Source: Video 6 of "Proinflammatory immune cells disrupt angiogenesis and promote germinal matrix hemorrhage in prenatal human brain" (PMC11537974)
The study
The authors ask how immune cells of the prenatal human and mouse brain interact with growing blood vessels. One test is a culture assay: human umbilical vein endothelial cells (HUVEC) are seeded on Matrigel, alone or with cells sorted from prenatal human brain, and their arrangement into branches is followed.

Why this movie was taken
It is one of a set of conditions in that assay. It most likely shows 20,000 HUVEC with CD45+ (immune) cells from brain at 14-19 gestational weeks. The file has no descriptive caption; the text cites Videos 6 and 7 together for CD45+ and CD45- (non-immune) cells of this age, so CD45- cells are possible. The number of added cells (10,000 or 20,000) is not given. Single greyscale panel of a well of a 96-well plate, Incucyte S3, 4x objective, no fluorescence visible; the two cell types are not colour-coded. Printed clock 0 h to 1 d 15 h (39 h), about 10 min per frame. Field 4.34 x 3.25 mm; scale bar 1 mm.

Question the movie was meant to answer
How do the cells arrange themselves over time, and do branches form, lengthen or persist in this co-culture?

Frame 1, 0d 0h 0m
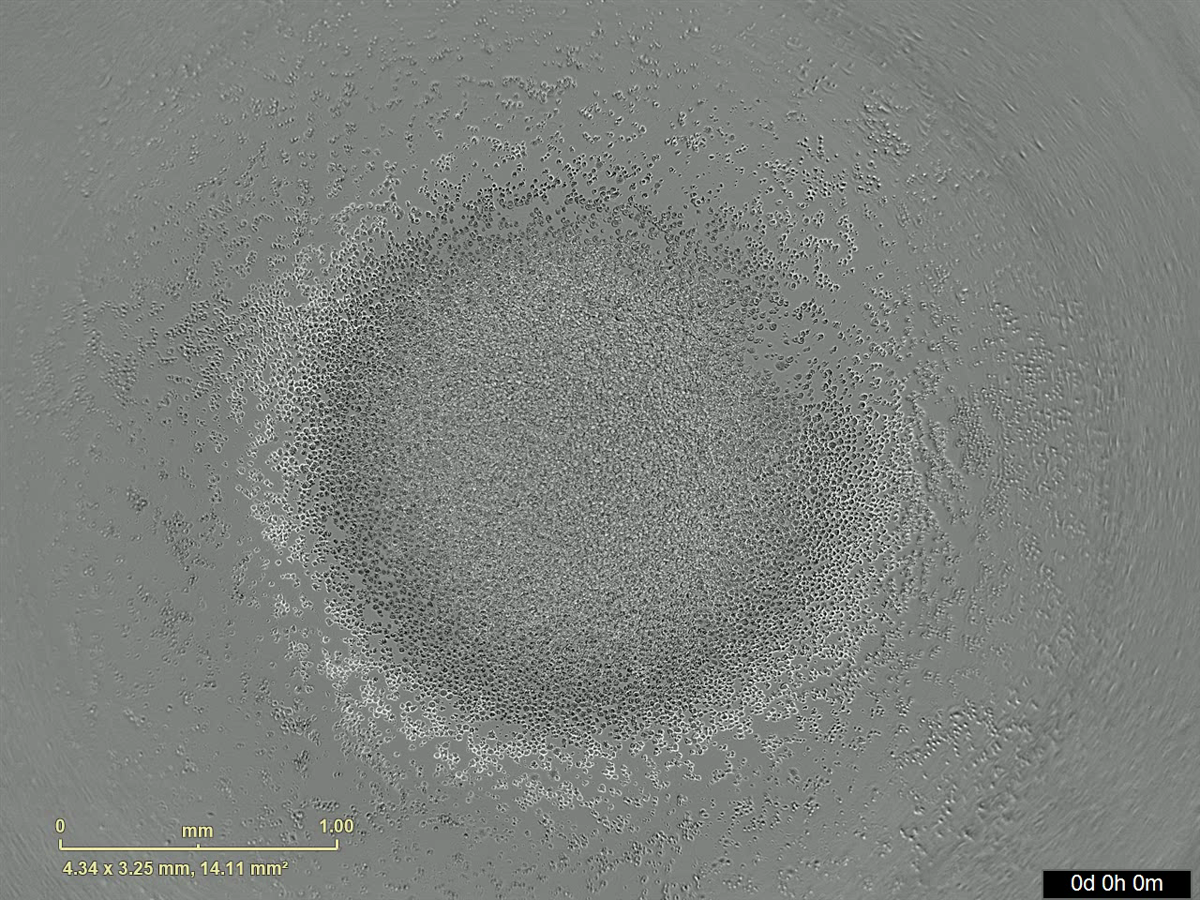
Endothelial cells from umbilical vein (HUVEC) have just settled on Matrigel, a laminin- and collagen IV-rich basement-membrane gel, together with cells sorted from prenatal brain, most likely CD45+ immune cells. In other work on this gel, HUVEC grip the matrix through integrins, spread, and pull with actomyosin. Tension travels through the soft gel, so neighbours align, join by VE-cadherin and gather into cords around cell-free meshes, usually within hours. Such networks later coarsen and collapse as contraction outlasts adhesion and survival. Brain CD45+ cells at this age would be largely microglia and other myeloid cells, which could bridge or guide endothelial cells, secrete angiogenic or inflammatory factors, or remodel the matrix. The experiment asks whether their presence changes branch formation and persistence; the two populations cannot be told apart here.

At time zero the cells have not organised. Nearly all that can be resolved are round and unspread, with no elongated cells, cords or meshes. They are packed almost edge to edge in a central disc about 2.3 mm across, thinning to scattered singles and small clumps outside, probably because they settled into a dip in the gel. A cell-poor notch already indents the disc at its upper right. This uneven density matters: crowded cells may contract into sheets or aggregates, whereas the sparser rim and the notch leave room for branches and meshes.

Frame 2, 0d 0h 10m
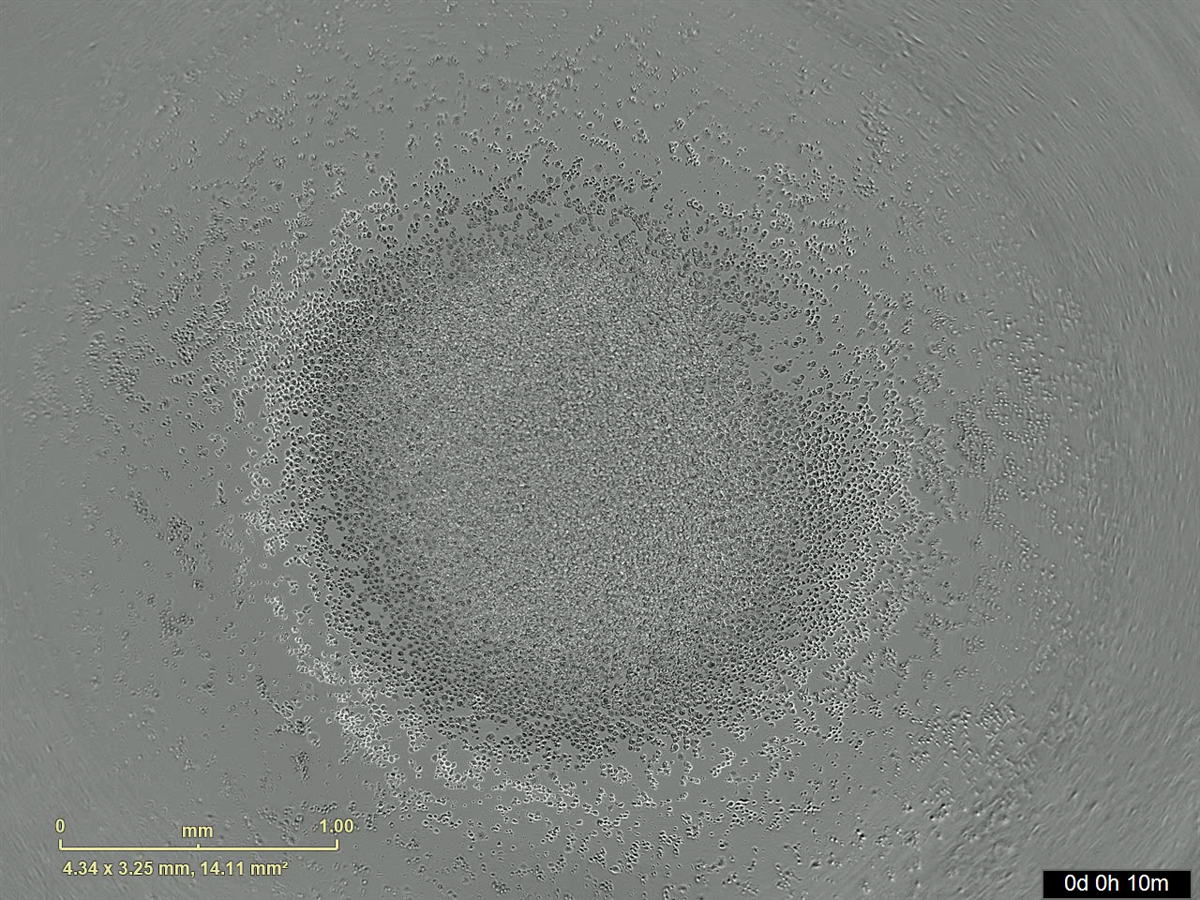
The cells are still settling and have not begun to build a network. Nearly all that can be resolved remain round, with no elongated cells, aligned neighbours or cords. The crowded disc keeps its size, but cells at its lower and left rim are a little less evenly packed, with small gaps and short chains or clumps of touching cells.

This slight rearrangement is probably mostly passive: weakly attached cells may still roll or slide on the sloping gel, and the gel itself may shift as the plate warms. Early cell-cell sticking could add to it, but actomyosin pulling would be expected to come with spreading or elongation, which is not visible. Ten minutes probably allows first integrin contacts, while spreading and traction usually take longer. The crowded centre is too blurred to judge cell shape, and nothing yet reveals an effect of the brain-derived cells.

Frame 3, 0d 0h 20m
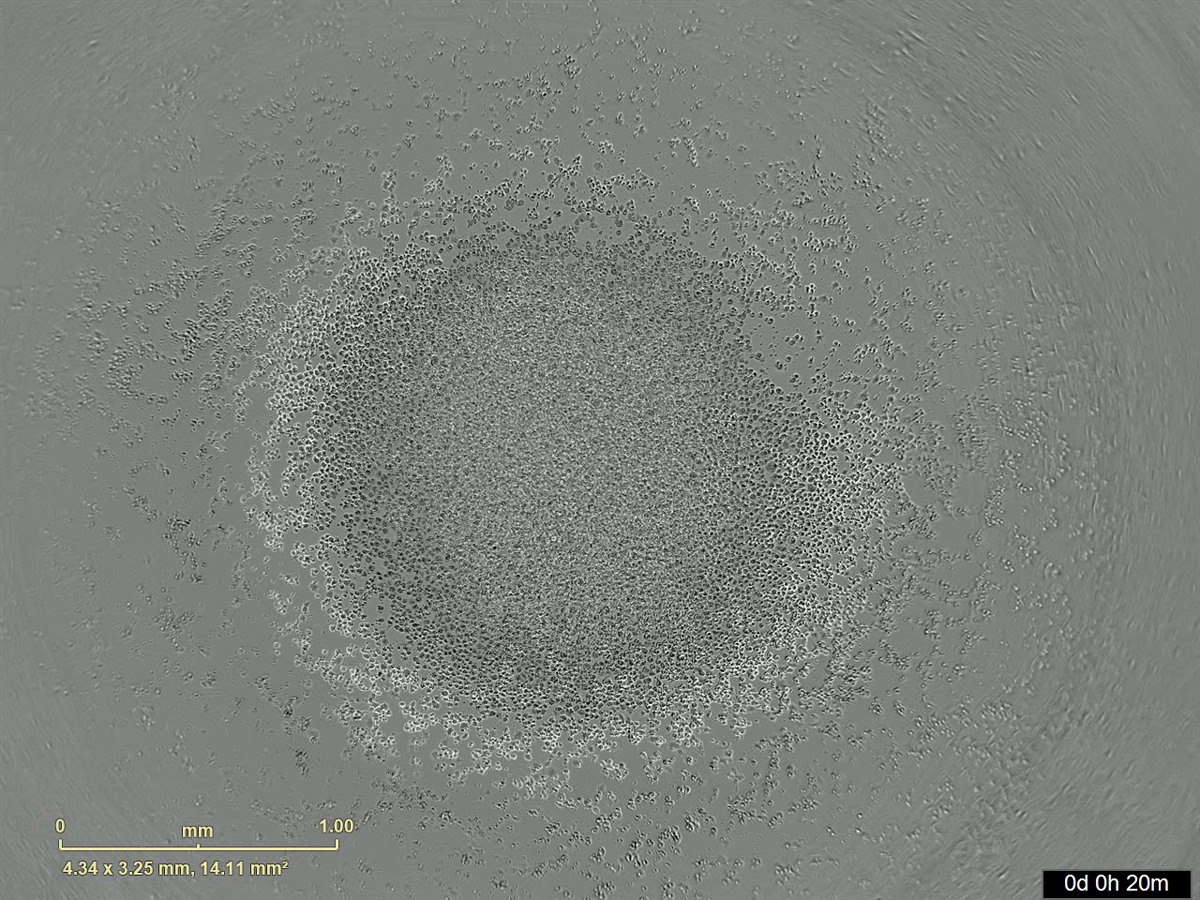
The cells are still settling rather than building a network. Rim cells shift by only a few micrometres, so the disc has barely tightened. Some small gaps along its lower rim are partly refilled by round cells, but one at the lower left, present since the start, keeps its place. Just outside, more cells touch in short chains and irregular clumps, and none has visibly elongated or formed a cord.

Gaps that come and go are probably passive shuffling: loosely held cells roll or slide down the gel and stick where they collide, through early cadherin or other adhesive contacts. A gap that stays suggests that the cells around it are already less free to move. Weak early traction could contribute, but coordinated pulling should stretch and align cells, which is not seen. A focus shift makes the rim look tighter and its surroundings softer than they are.

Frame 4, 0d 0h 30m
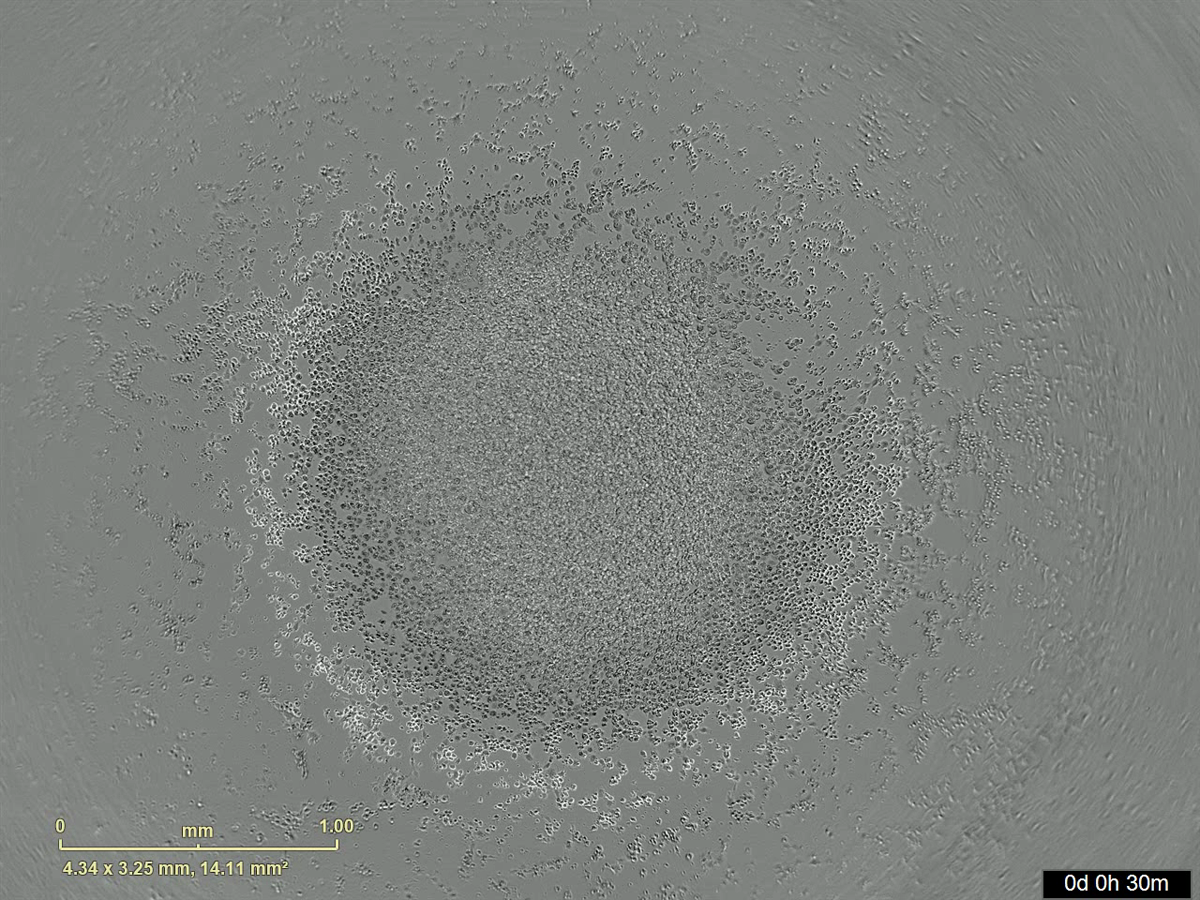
The cells are starting to shift from loose settling to sticking together, but there is still no network. Along the lower and left rim of the crowded disc, the even packing is breaking into short chains and clumps with bare gel between them, and the small lower-left gap widens. At the same time rim cells and clumps outside the disc all move slightly toward its centre, by about 7 µm in these ten minutes.

A gap that stays and widens while its surroundings move inward together suggests that neighbouring cells are beginning to hold and draw together, probably through early cadherin contacts and weak traction on the gel. Passive sliding toward the dip remains possible, because the cells still look round, with no clear elongation or alignment. Focus has changed across the dense centre, so its coarser texture cannot be read as spreading. Any contribution from the brain-derived cells remains unresolved.

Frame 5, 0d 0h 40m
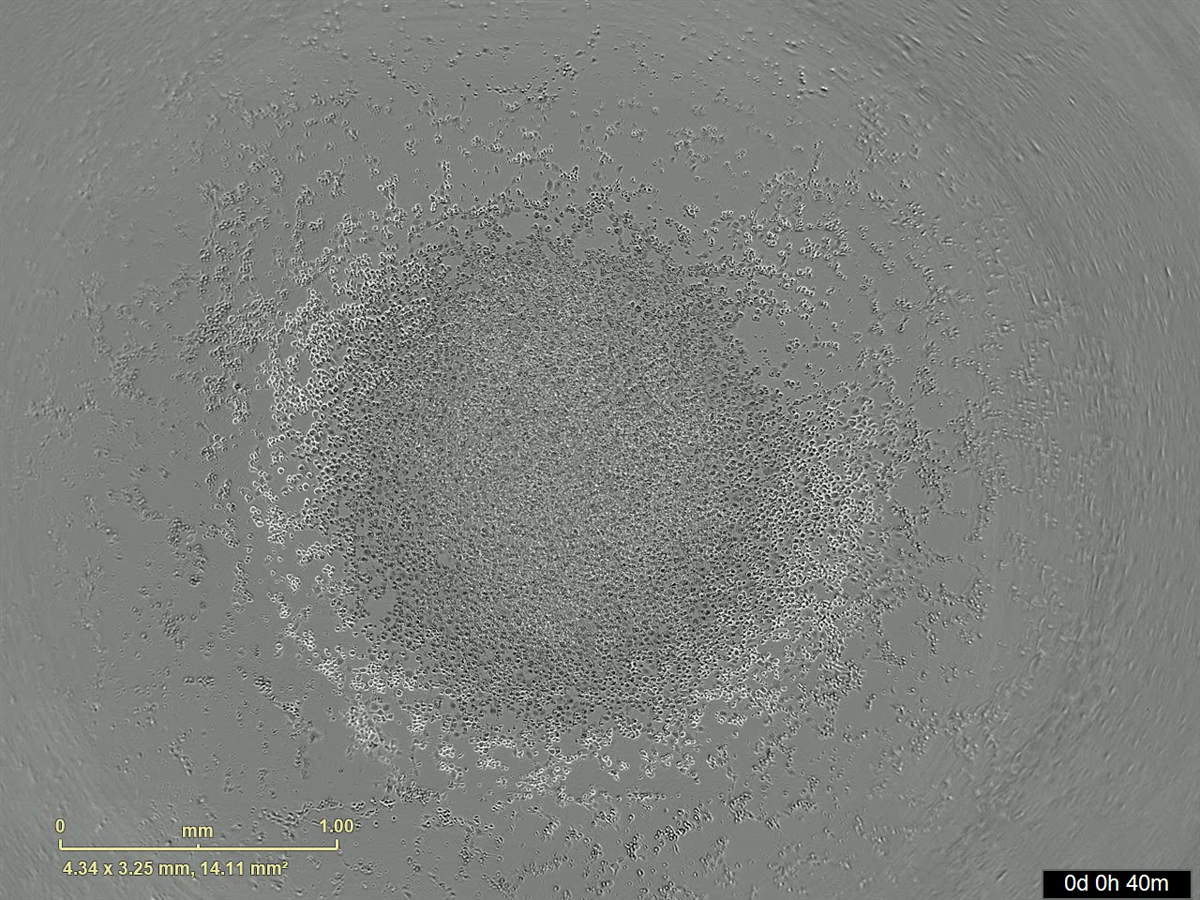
The cells are still in the early adhesion phase, creeping inward slowly without forming a network. The rim and the clumps outside it again move about 5-9 µm toward the centre. At the upper right of the crowded disc, the cell-poor notch present since the start persists, and its inner border is now a little cleaner, lined by touching round cells. The small opening within the lower left of the dense region also persists and is slightly wider.

Because gaps keep their shape while the cells around them move together, the cells are probably becoming attached to the gel and to each other through integrin and cadherin contacts, and no longer rolling freely. Part of the motion may be the soft gel itself being drawn in, carrying cells with it. Focus has moved again, which explains why more individual cells can be resolved toward the centre; this is not spreading or loosening. No elongation, alignment or cords indicate organised traction yet, and no role for the brain-derived cells can be separated out.

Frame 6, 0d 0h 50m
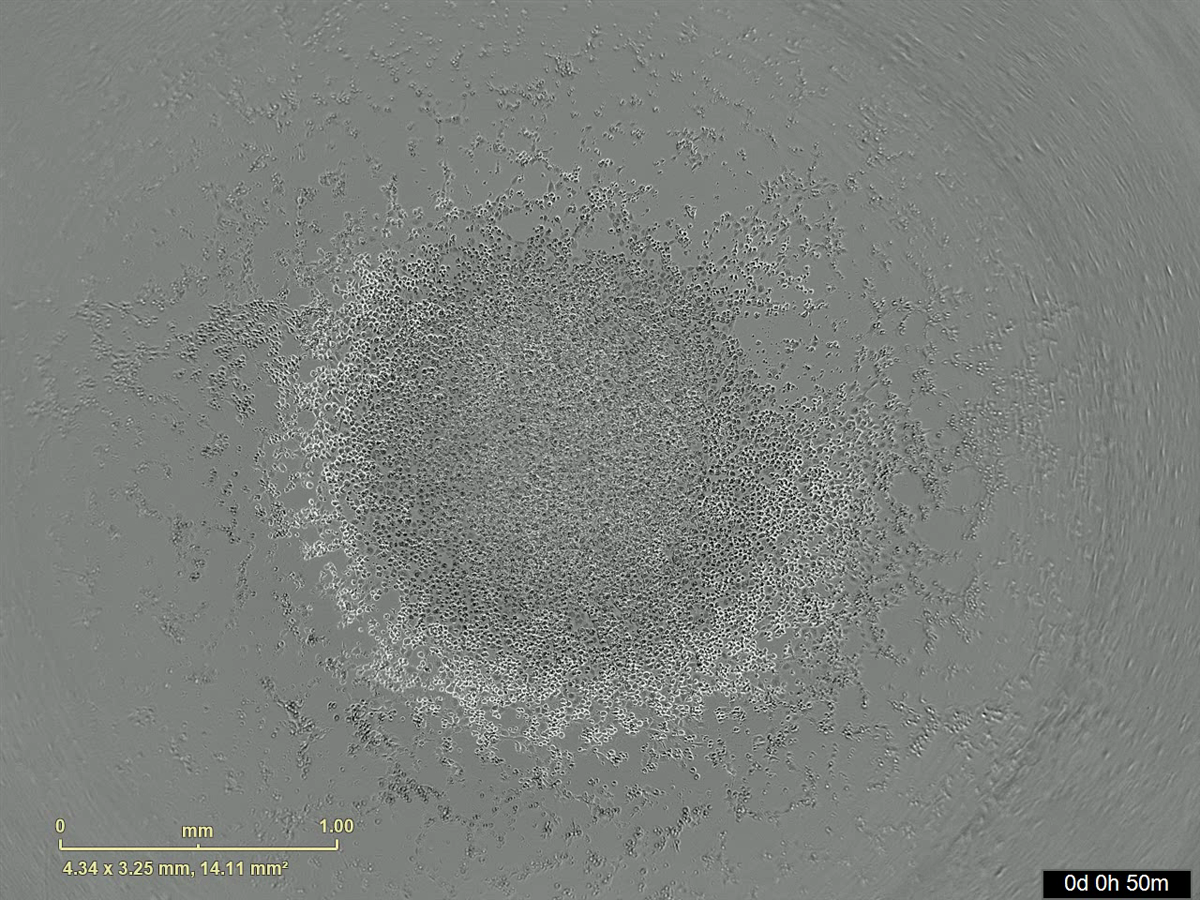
The cells appear to be moving from resting contact to active adhesion, most evidently around the rim of the crowded disc. Along the lower and left rim, loosely spaced cells and small clumps sit closer together and slightly inward, and outside it more cells belong to short, irregular, branching strings with barer gel between. A few rim cells at the bottom seem to carry thin extensions toward neighbours, which would be the first sign of probing, but at this magnification they are only tentative.

Two small openings in the lower-left part of the disc keep their places while the rim around them rearranges, which supports anchoring of the inner cells. Probably integrin-based protrusions and cadherin contacts are starting to draw the sparser cells together, although sliding down the gel could also move them inward. The bright inner edge is partly a focus change. No cords or enclosed meshes have formed, and the brain-derived cells remain indistinguishable.

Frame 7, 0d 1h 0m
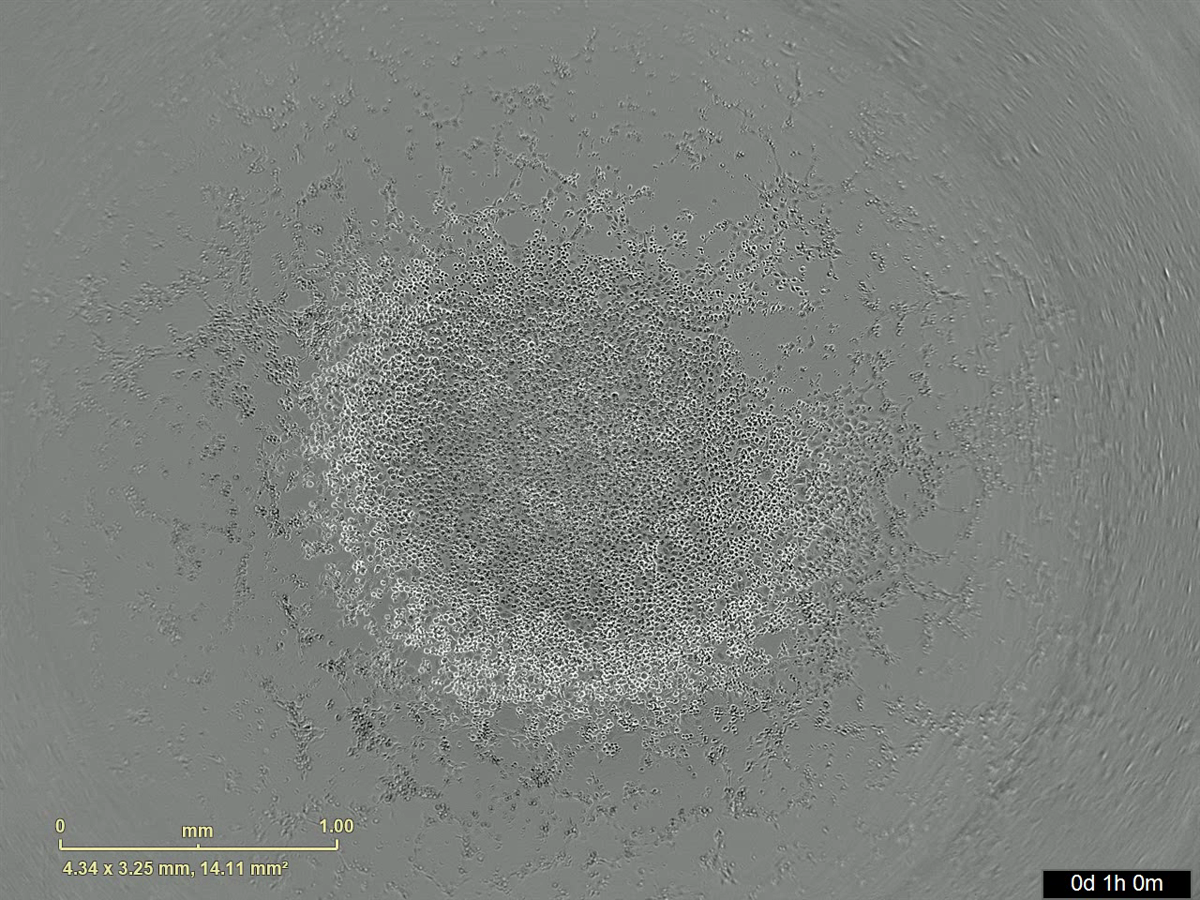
The cells are now linking as well as gathering, and the first real sign of active reach is in the sparse surroundings. Above the crowded disc, clumps that were separate or loosely strung are joined by thin, straight links, and similar fine lines run between clusters at the upper right. These are probably HUVEC protrusions gripping the gel and meeting neighbours, which strengthens the tentative extensions I noted at 50 minutes. At the upper rim and on the right, cells border a few rounded bare patches, possible forerunners of meshes, but none is enclosed by continuous cords.

Inward movement continues, by about 9 µm at the rim and 6 µm among clumps farther out. Because it reaches cells well outside the packed disc while the well edge stays put, early traction carried through adhesion and the soft gel is a likely cause, although sliding downslope could contribute. The much larger apparent step of the bright rim is a focus change. Inside, cells remain round and tightly packed; the clearer centre reflects focus, not spreading.

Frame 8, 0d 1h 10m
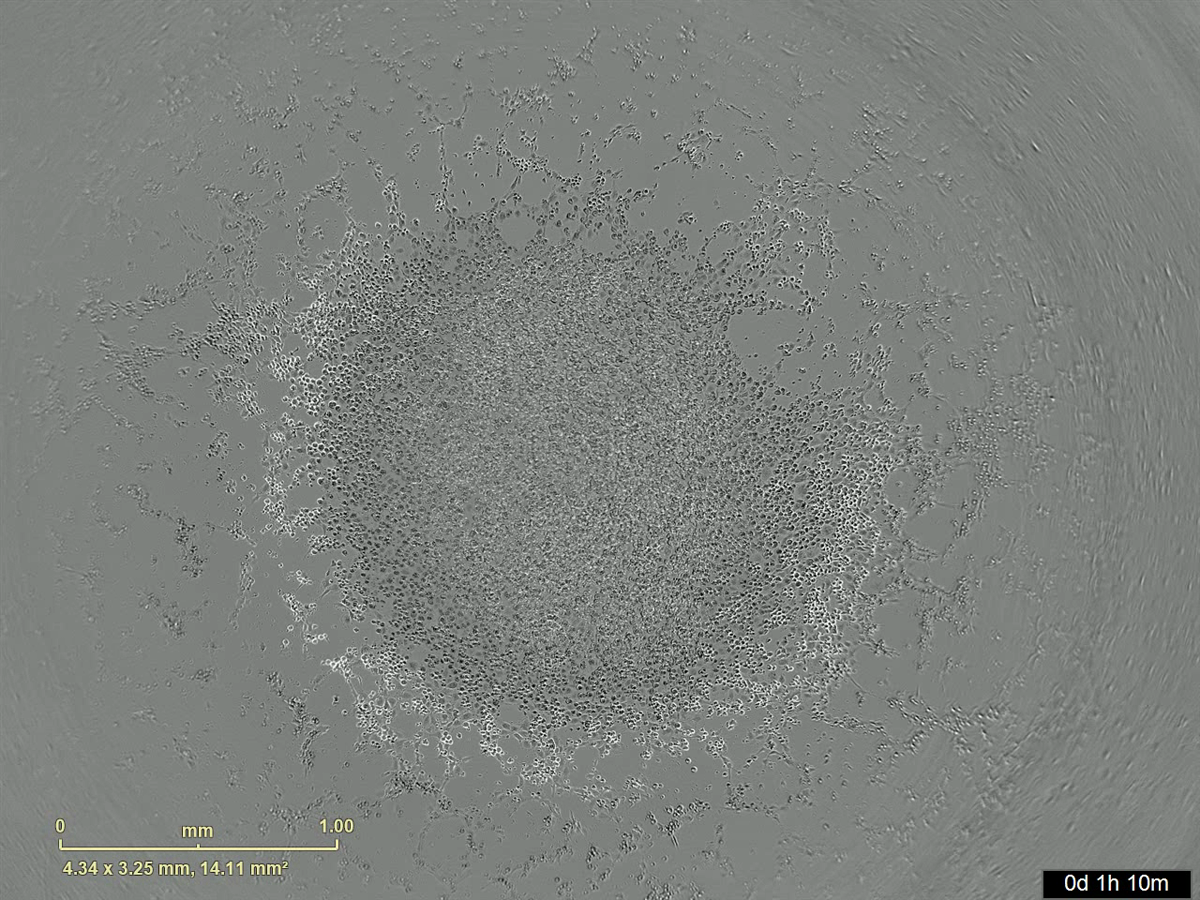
The rim cells are beginning to link into short strands, while the packed centre shows no resolvable reorganisation. Along the lower and lower-left border, the more even fringe has given way to clumps and chains separated by bare gel, with a few thin straight links between them. Flatter, low-contrast cells lie among the round ones there. These are probably endothelial cells starting to spread through integrins, with cadherin contacts and early actomyosin tension drawing neighbours into strands. At the upper rim, cells nearly ring a small rounded bare patch, a possible first mesh, though its border is not yet a continuous cord.

The rim and the clumps outside it move inward again, by about 10 µm; since 30 minutes they have come some 30-40 µm closer to the centre, a steady creep rather than a collapse. Now that spreading cells are visible, contraction of cells and gel together becomes a better explanation than sliding alone. The focal plane has moved again, making the fringe clearer and the centre blurred, so some links may only be newly visible. The brain-derived cells remain indistinguishable.

